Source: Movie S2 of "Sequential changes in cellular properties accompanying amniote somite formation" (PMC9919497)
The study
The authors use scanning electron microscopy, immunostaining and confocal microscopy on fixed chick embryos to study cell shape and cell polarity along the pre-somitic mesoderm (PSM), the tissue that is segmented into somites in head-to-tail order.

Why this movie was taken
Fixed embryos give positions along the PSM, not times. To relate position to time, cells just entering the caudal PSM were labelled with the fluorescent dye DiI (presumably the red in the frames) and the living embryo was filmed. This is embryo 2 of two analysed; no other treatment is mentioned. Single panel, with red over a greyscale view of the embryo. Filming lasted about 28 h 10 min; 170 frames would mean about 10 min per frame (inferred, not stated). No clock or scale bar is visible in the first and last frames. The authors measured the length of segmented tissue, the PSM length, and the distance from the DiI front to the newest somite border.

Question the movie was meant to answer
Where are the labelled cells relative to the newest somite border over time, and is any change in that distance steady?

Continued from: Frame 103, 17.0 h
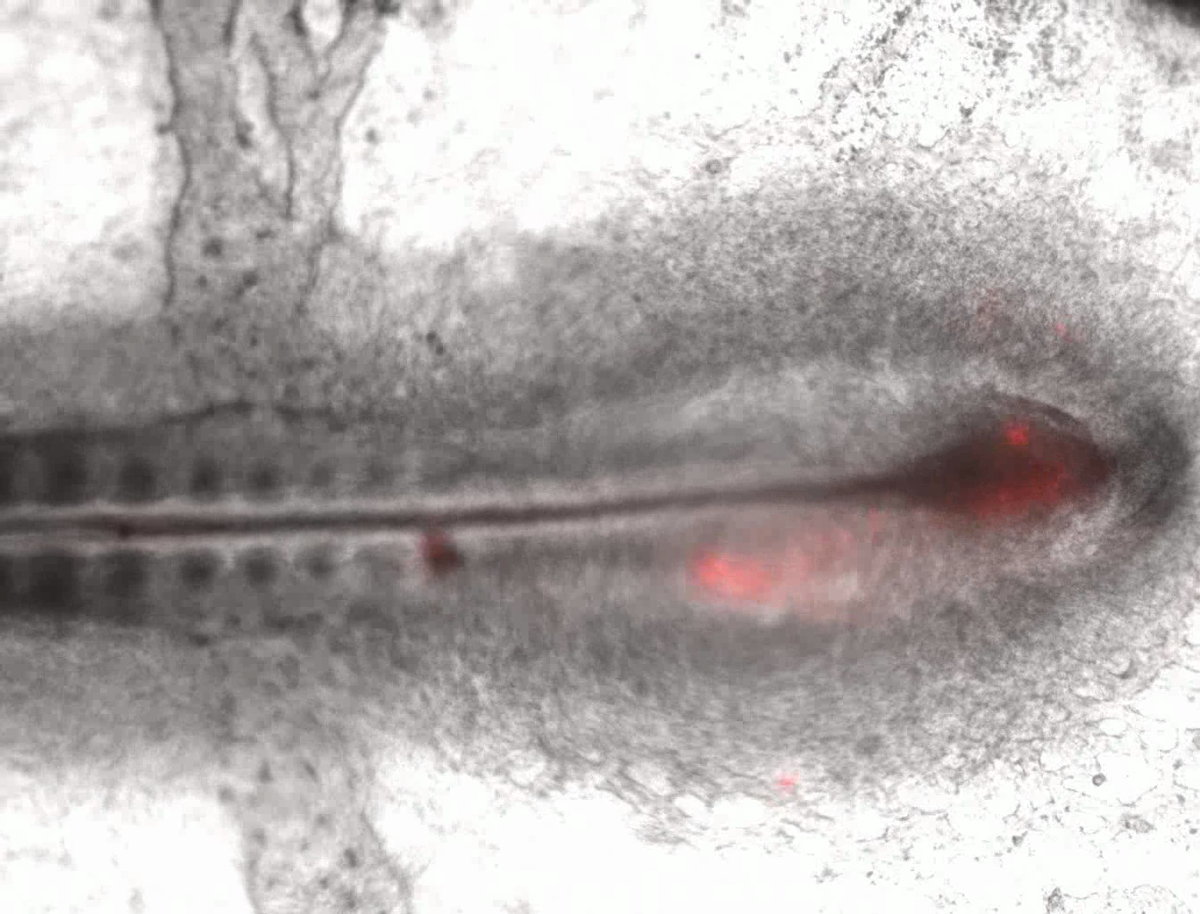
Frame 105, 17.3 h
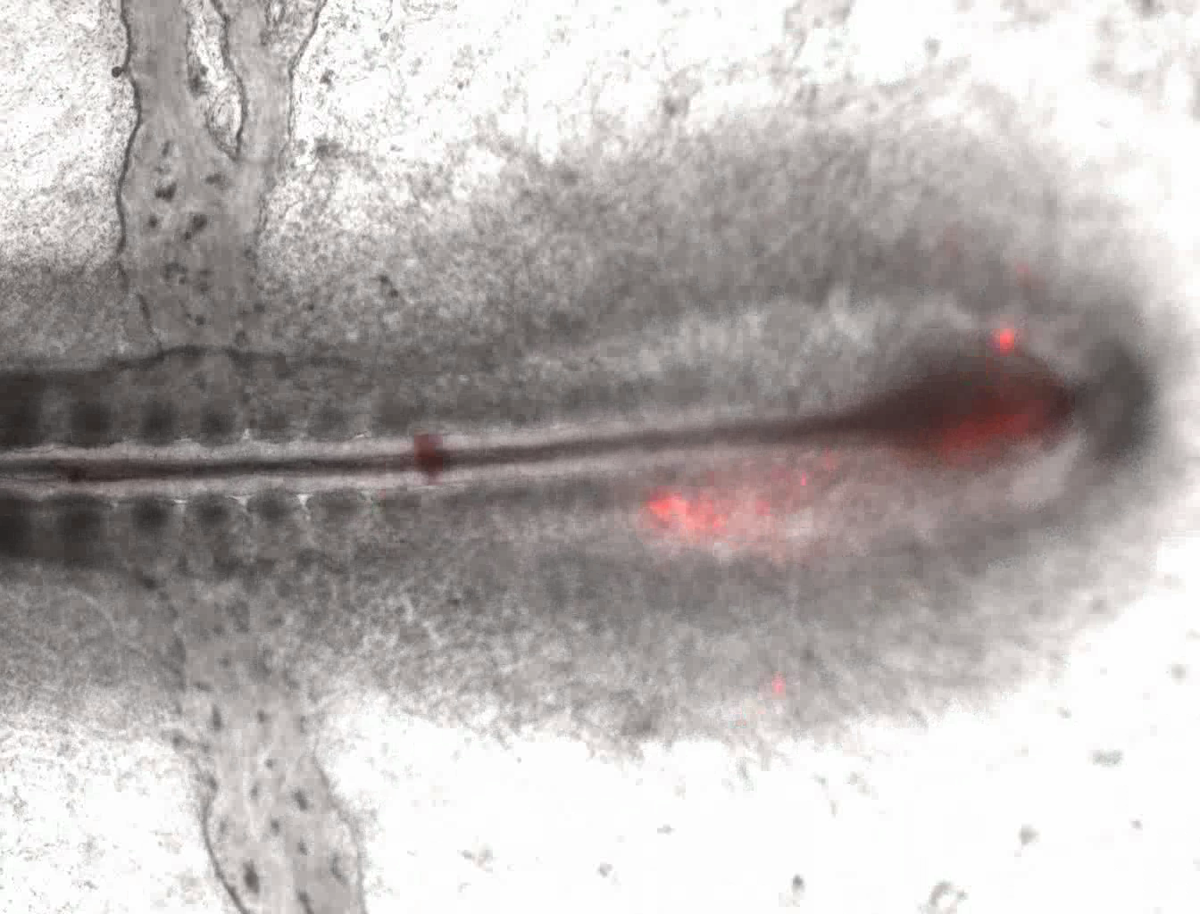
The embryo slides slightly over its support, showing which dye belongs to living tissue. In the first 10 minutes everything shifts together, as in earlier repositionings. In the second, the somites, vessels, lateral cluster and tail-bud label drift headward and toward the DiI-labelled side, while the dark flank patch, the bright spot over the bud and an isolated lateral speck stay put. The patch ends up over the axis and the spot just outside the bud's edge.

That spot is therefore probably stuck dye or debris, not a tail-bud cell leaving. Only the label along the bud's flank and caudal margin clearly belongs to the bud.

The faint block behind the last clear somites is better defined, but the trunk has come into sharper focus while the bud has blurred. Refocusing probably also explains the more granular lateral DiI and the lost bud crease. The gap to the lateral front is essentially unchanged. The tail end drifts headward slightly less than the somites, which fits continued extension but could also be a small rotation during the slide.

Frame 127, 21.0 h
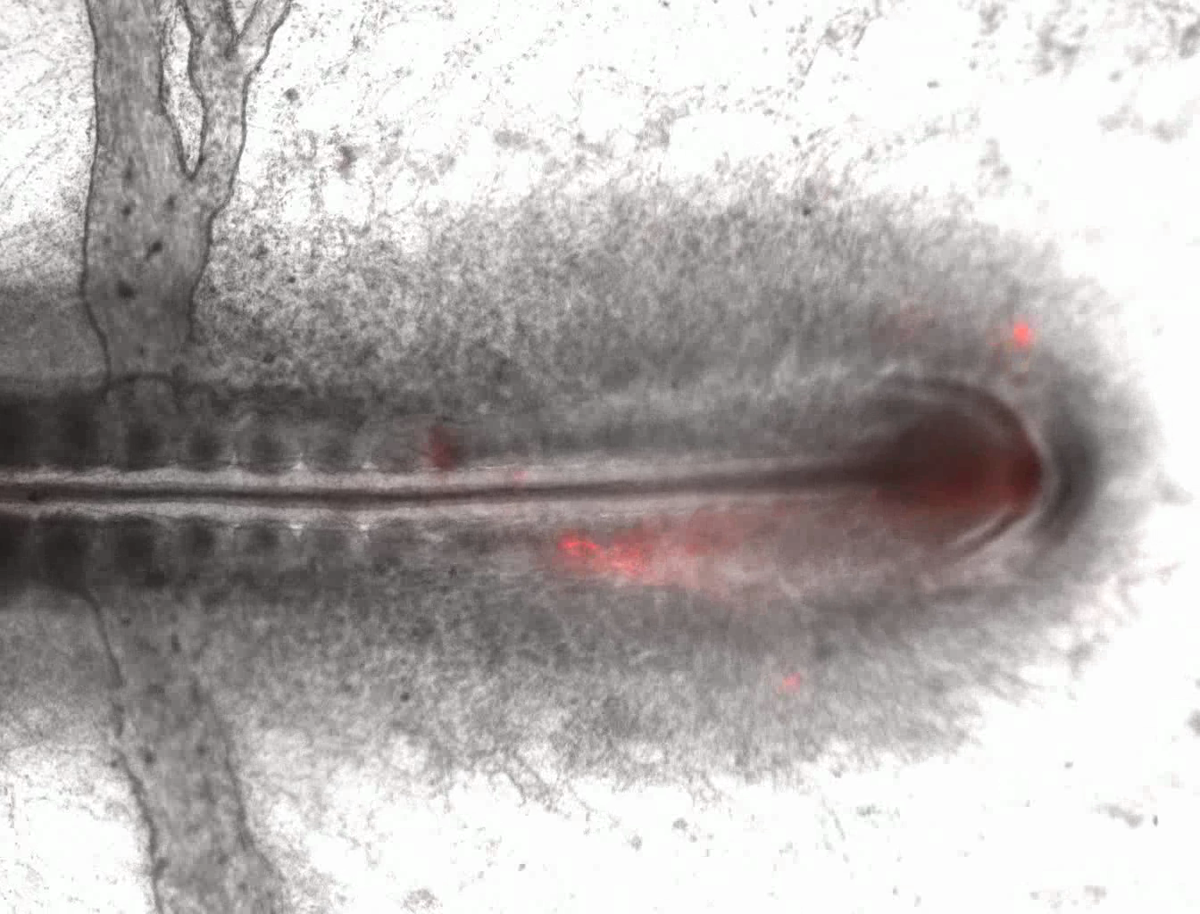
Segmentation is now closing on the lateral labelled cells faster than before. About two more somite pairs have become distinct (the last still soft), near the 2.4 expected. The stretch from a given somite to the lateral DiI front no longer lengthens and even shortens by about 5%, so nothing offsets those borders: the gap falls from roughly four or five somite lengths to two or three. Stretching between trunk and tail fades from a few per cent of a somite length every 10 minutes to none that can be detected by about 20 h. The approach in distance is therefore not steady, because segmentation continues while elongation dies away. In other chick embryos elongation likewise slows while somites keep forming at a nearly constant rate, so the PSM shrinks (PMC4384752). The lateral label keeps drawing out into a tailward trail.

The tail bud shortens and rounds up while a curved crease deepens around both its sides, probably the tail and body folds starting to lift it. Its label shifts from the flank toward the tip, which folding could cause without cell migration.

The embryo slides headward over its support, mostly before 19.2 h, and straightens. The dark patch, bright spot and isolated speck hold their spacing, supporting the view that they are stuck to the support.

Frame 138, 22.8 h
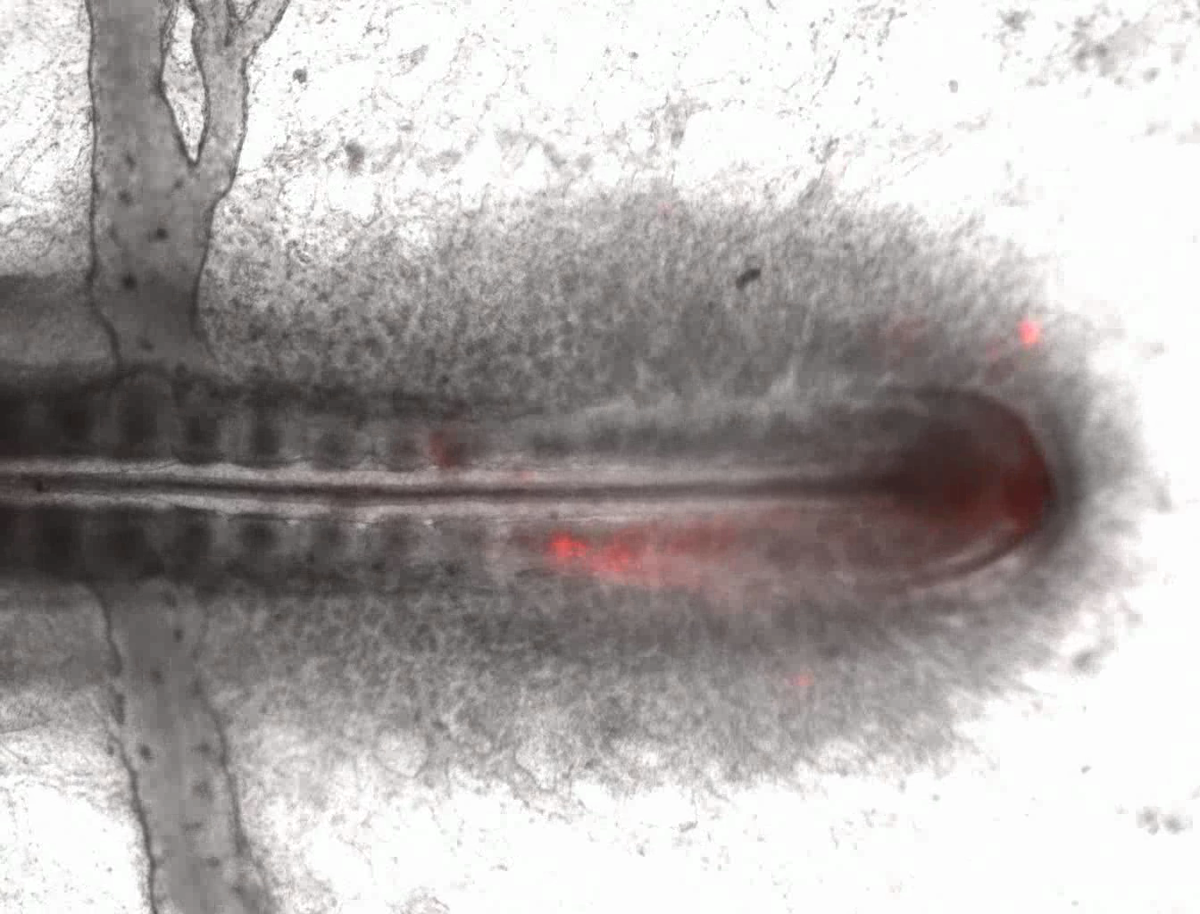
Segmentation keeps closing on the lateral labelled cells, which now lie in the head-end PSM. About one more somite pair has become distinct, with a fainter block behind it, close to the 1.2 pairs expected in this time. The DiI front also moves headward by roughly a sixth of a somite length while the readable somites stay about where they were. The gap therefore falls to between about half and nearly two somite lengths, depending on whether the newest, softer block is counted. Tissue between front and somites no longer lengthens, supporting the slowdown in stretching noted at 21.0 h.

Caudal to the front, the tissue still lengthens by a few percent between the lateral cluster and the tail tip, and a faint labelled trail persists there. The tail bud tip advances slightly and, late in the interval, closes the pale gap to the dark crescent behind it. This probably reflects tail outgrowth and folding, though blur contributes. Its label stays around the tip.

The stuck patch now overlies the newest somites opposite the label, so it should not be read as labelled cells entering a somite.

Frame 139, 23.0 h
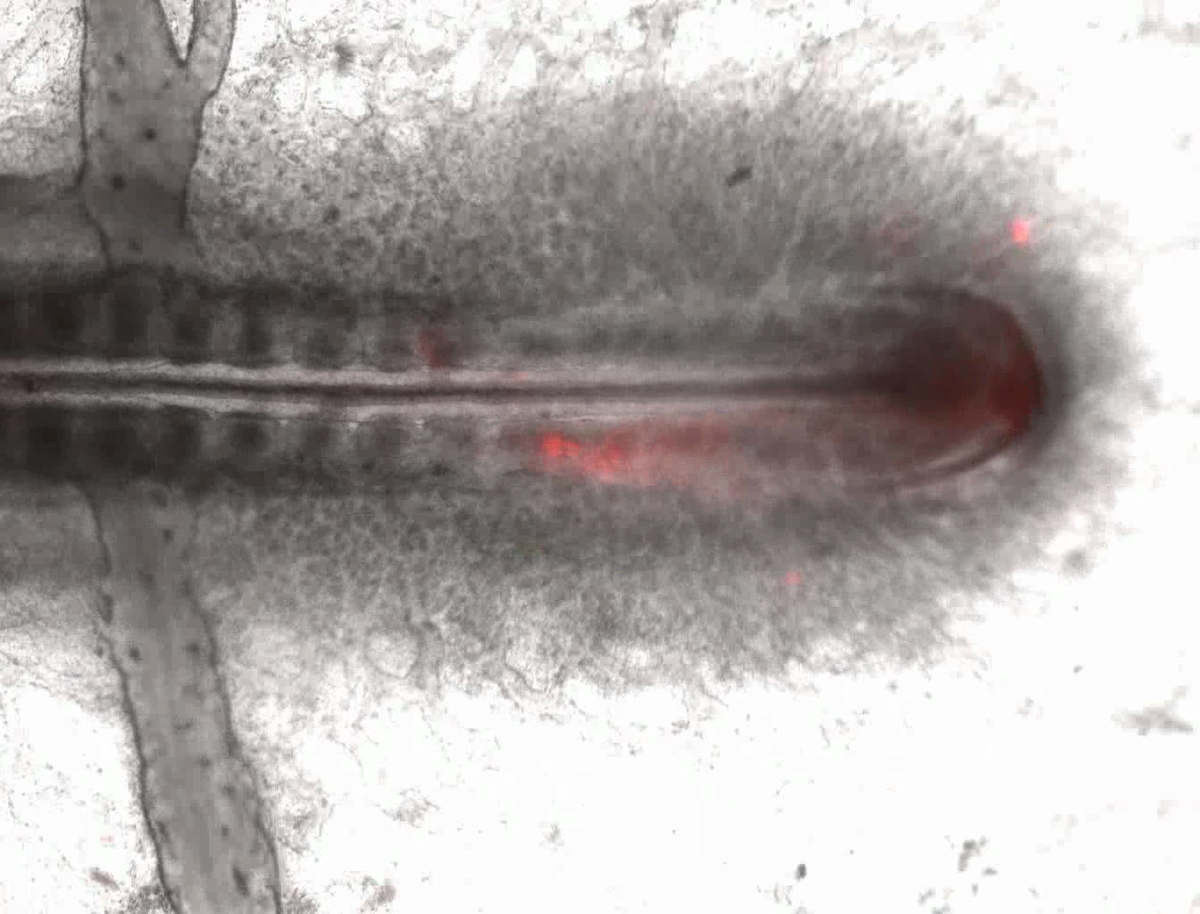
The embryo shows no resolvable segmentation or elongation over these roughly 10 minutes, about a ninth of a typical chick somite cycle. Somites, the large extraembryonic vessels, the lateral DiI cluster and the tail bud tip all shift together, mainly sideways, with no gradient from trunk to tail. Earlier short intervals did show such a gradient, so elongation really has slowed. The stuck patch and specks move with them, so this time the whole culture was repositioned in the field rather than the embryo sliding over its support.

The lateral DiI front therefore stays between about half and nearly two somite lengths behind the newest border, depending on which is counted. The faint block behind the last clear somites is no better defined, so I would not count another step in the approach.

The tail bud tip still abuts the dark crescent behind it, and the curved crease on its DiI-labelled side persists. That makes the contact seen at 22.8 h less likely to be a momentary blur, and fits continued tail folding, though overlap in depth could look the same.

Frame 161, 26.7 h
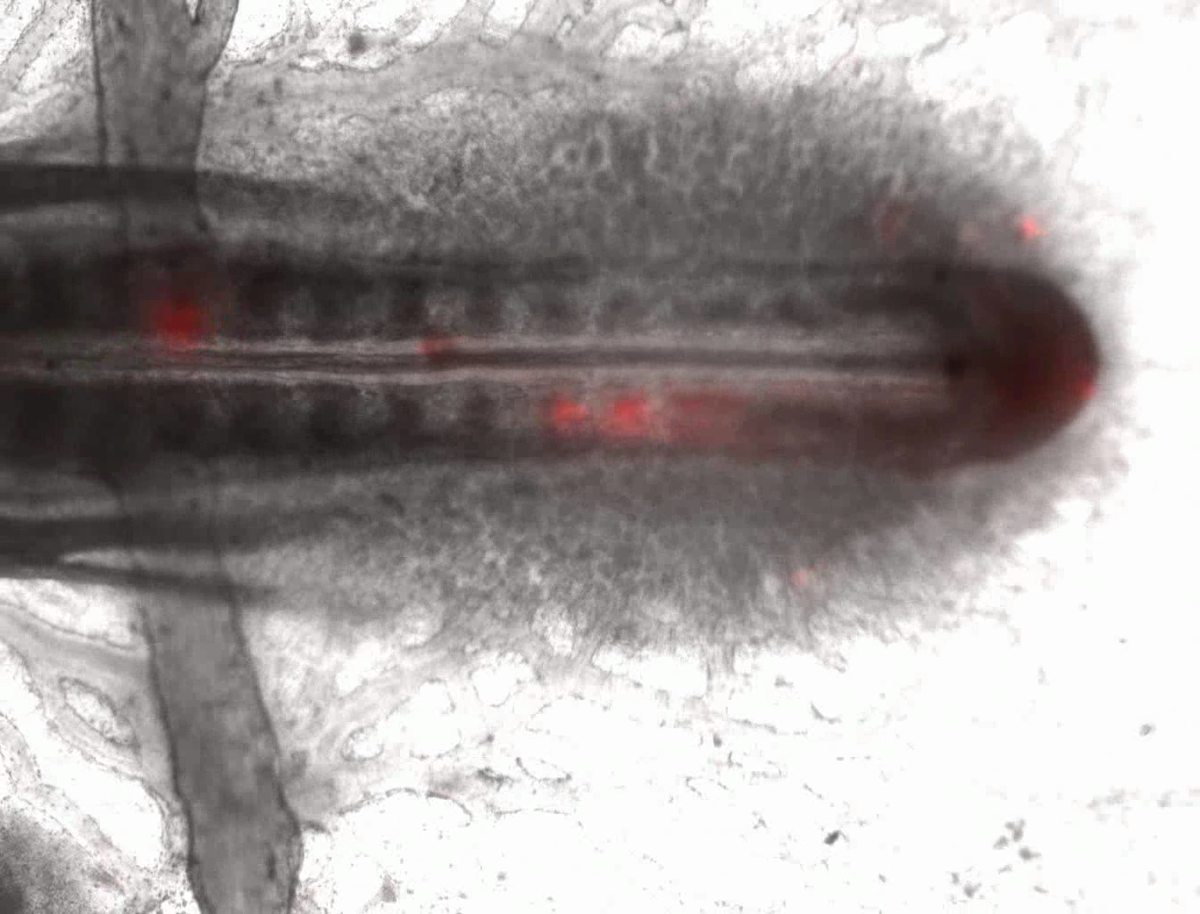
Segmentation has reached the head end of the lateral labelled cells. About two more somite pairs have become distinct, the last still soft, against about 2.4 expected. On the unlabelled side, dark blocks separated by pale gaps now lie level with the front of the label. On the labelled side the same blocks coincide with two bright DiI spots about one somite apart. The DiI front holds its place relative to specks stuck to the support, so borders advanced to it rather than cells migrating forward. The foremost labelled cells are therefore probably being taken into a forming somite, though cells and epithelial walls are not resolved.

The tail bud moves tailward by over half a somite length, mostly after 25.5 h, taking its label with it and overriding the dark crescent. Overlap in depth therefore probably explains the contact seen at 22.8 h, as expected of a lifting tail.

Dark folds advance tailward along both flanks, probably lateral body or amniotic folds. A blurred DiI spot slides tailward past two or more somites on the opposite side, then starts back after about 26.3 h. It is probably carried on an overlying membrane or loose, rather than being labelled mesoderm in a somite.

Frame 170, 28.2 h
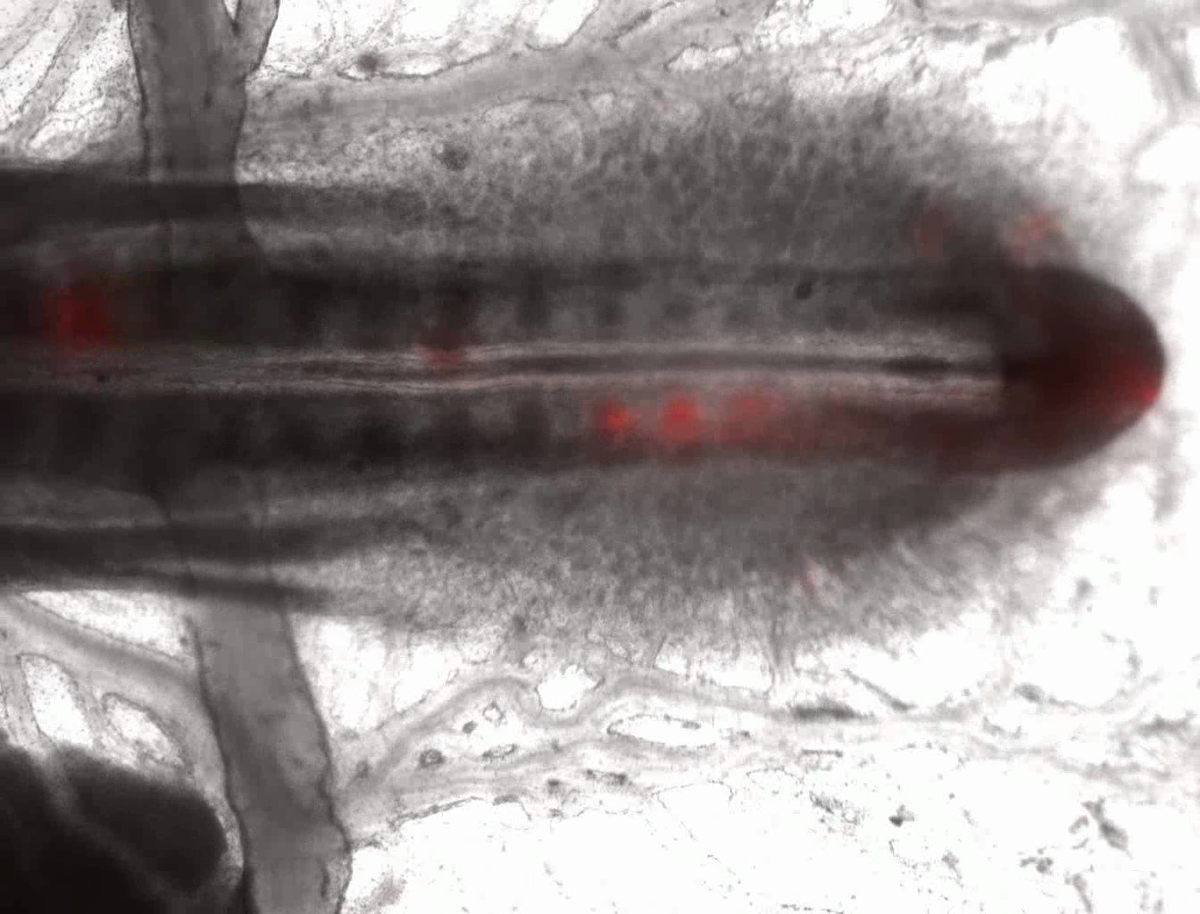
Segmentation has passed the head end of the lateral labelled cells. Discrete somite blocks with pale gaps between them now lie level with the first two DiI spots on both sides of the axis, the second clearer than 1.5 h ago. A third, softer block is forming level with the third spot. The spots lie about one somite length apart and centre on the blocks, so labelled cells are probably being sorted into successive somites. Their individual positions and the somite walls are not resolved. The DiI front moves tailward in step with the somites and vessels, so borders advanced over the label and the cells did not migrate to them.

The tail bud gains about a quarter somite length on the front and its head-side edge sharpens, consistent with outgrowth and tail folding.

The blurred spot over the midline is the stuck patch, which keeps its place with the other stuck specks as the embryo slides, so it is not axial tissue. The large spot opposite the label moves headward by more than a somite length after about 27.3 h while the somites move tailward, supporting loose or membrane-borne dye.

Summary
The chick embryo adds cells at its tail end while pre-somitic mesoderm (PSM) turns into somites at its head end, so labelled cells are overtaken by borders forming ever closer to them. From 0 to about 7 h, tail-end elongation roughly offset border formation. From about 3.7 h the DiI band tilted and stretched. Its midline part travelled with the end of the axial tissue, probably the regressing streak and then the tail bud, which looked club-shaped by 11.3 h. Its lateral part lagged in what is probably PSM on one side. Borders gained on this lateral part from about 8.8 h, clearly by 13.3 h. Axial stretching, measurable even over 10 minutes until about 17 h, faded to nothing detectable by about 20 h, and by 21 h the newest border lay two to three somite lengths away. The tail bud rounded, overrode the tissue behind it and probably began lifting. By 26.7 h somite blocks lay level with the front of the label. At 28.2 h two, and faintly a third, lay level with label on both sides of the axis.

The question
The movie largely answers it. The lateral DiI front began almost a full PSM length, about 13 somite lengths, behind the newest border (0.0 h) and stayed about as far in the image at 5.7 h. It was slightly nearer at 11.3 h, four to five somite lengths away at 17.3 h and half to nearly two at 22.8 h. The border reached it between about 25 and 27 h. The approach was not steady in image distance: a plateau, then closure, quickest between about 13 and 23 h. Counted in somites it was much steadier. About nine pairs formed between 8.8 and 28.2 h, roughly one every 2 h, somewhat slower than the 90 minutes reported for chick trunk somites (PMC11025740). Soft borders, refocusing and the missing scale bar prevent exact rates, and incorporation of single labelled cells is not resolved.

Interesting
1. One labelled population separated into a lagging lateral cluster and a tail-bud cluster, with label still near the tail tip at 28.2 h. The tail bud may retain progenitors while shedding PSM cells. The separation is clear; progenitor identity is not, and folding moves label too. Single-cell lineage tracing with SOX2/Brachyury staining could test this.

2. Tissue between the somites and lateral front lengthened until about 17 h, then shortened by about 5% by 21 h. Elongation thus stopped while somites kept forming. Other chick work links such a slowdown to falling cell ingression and motility under posterior Hox genes (PMC4384752). I am fairly confident of the slowdown, but tilt or culture decline could contribute. Landmark tracking in 3D, with FGF signalling raised or lowered, could separate these causes.

3. By 28.2 h a continuous labelled streak had become three spots about one somite length apart, each level with a somite block on the unlabelled side. Segmentation probably gathers labelled neighbours into blocks and clears the gaps between them, though patchy dye could exaggerate this. Confidence is moderate. Confocal filming of mosaic membrane label, followed by N-cadherin and MESO1 staining, could show whether walls form between the spots.

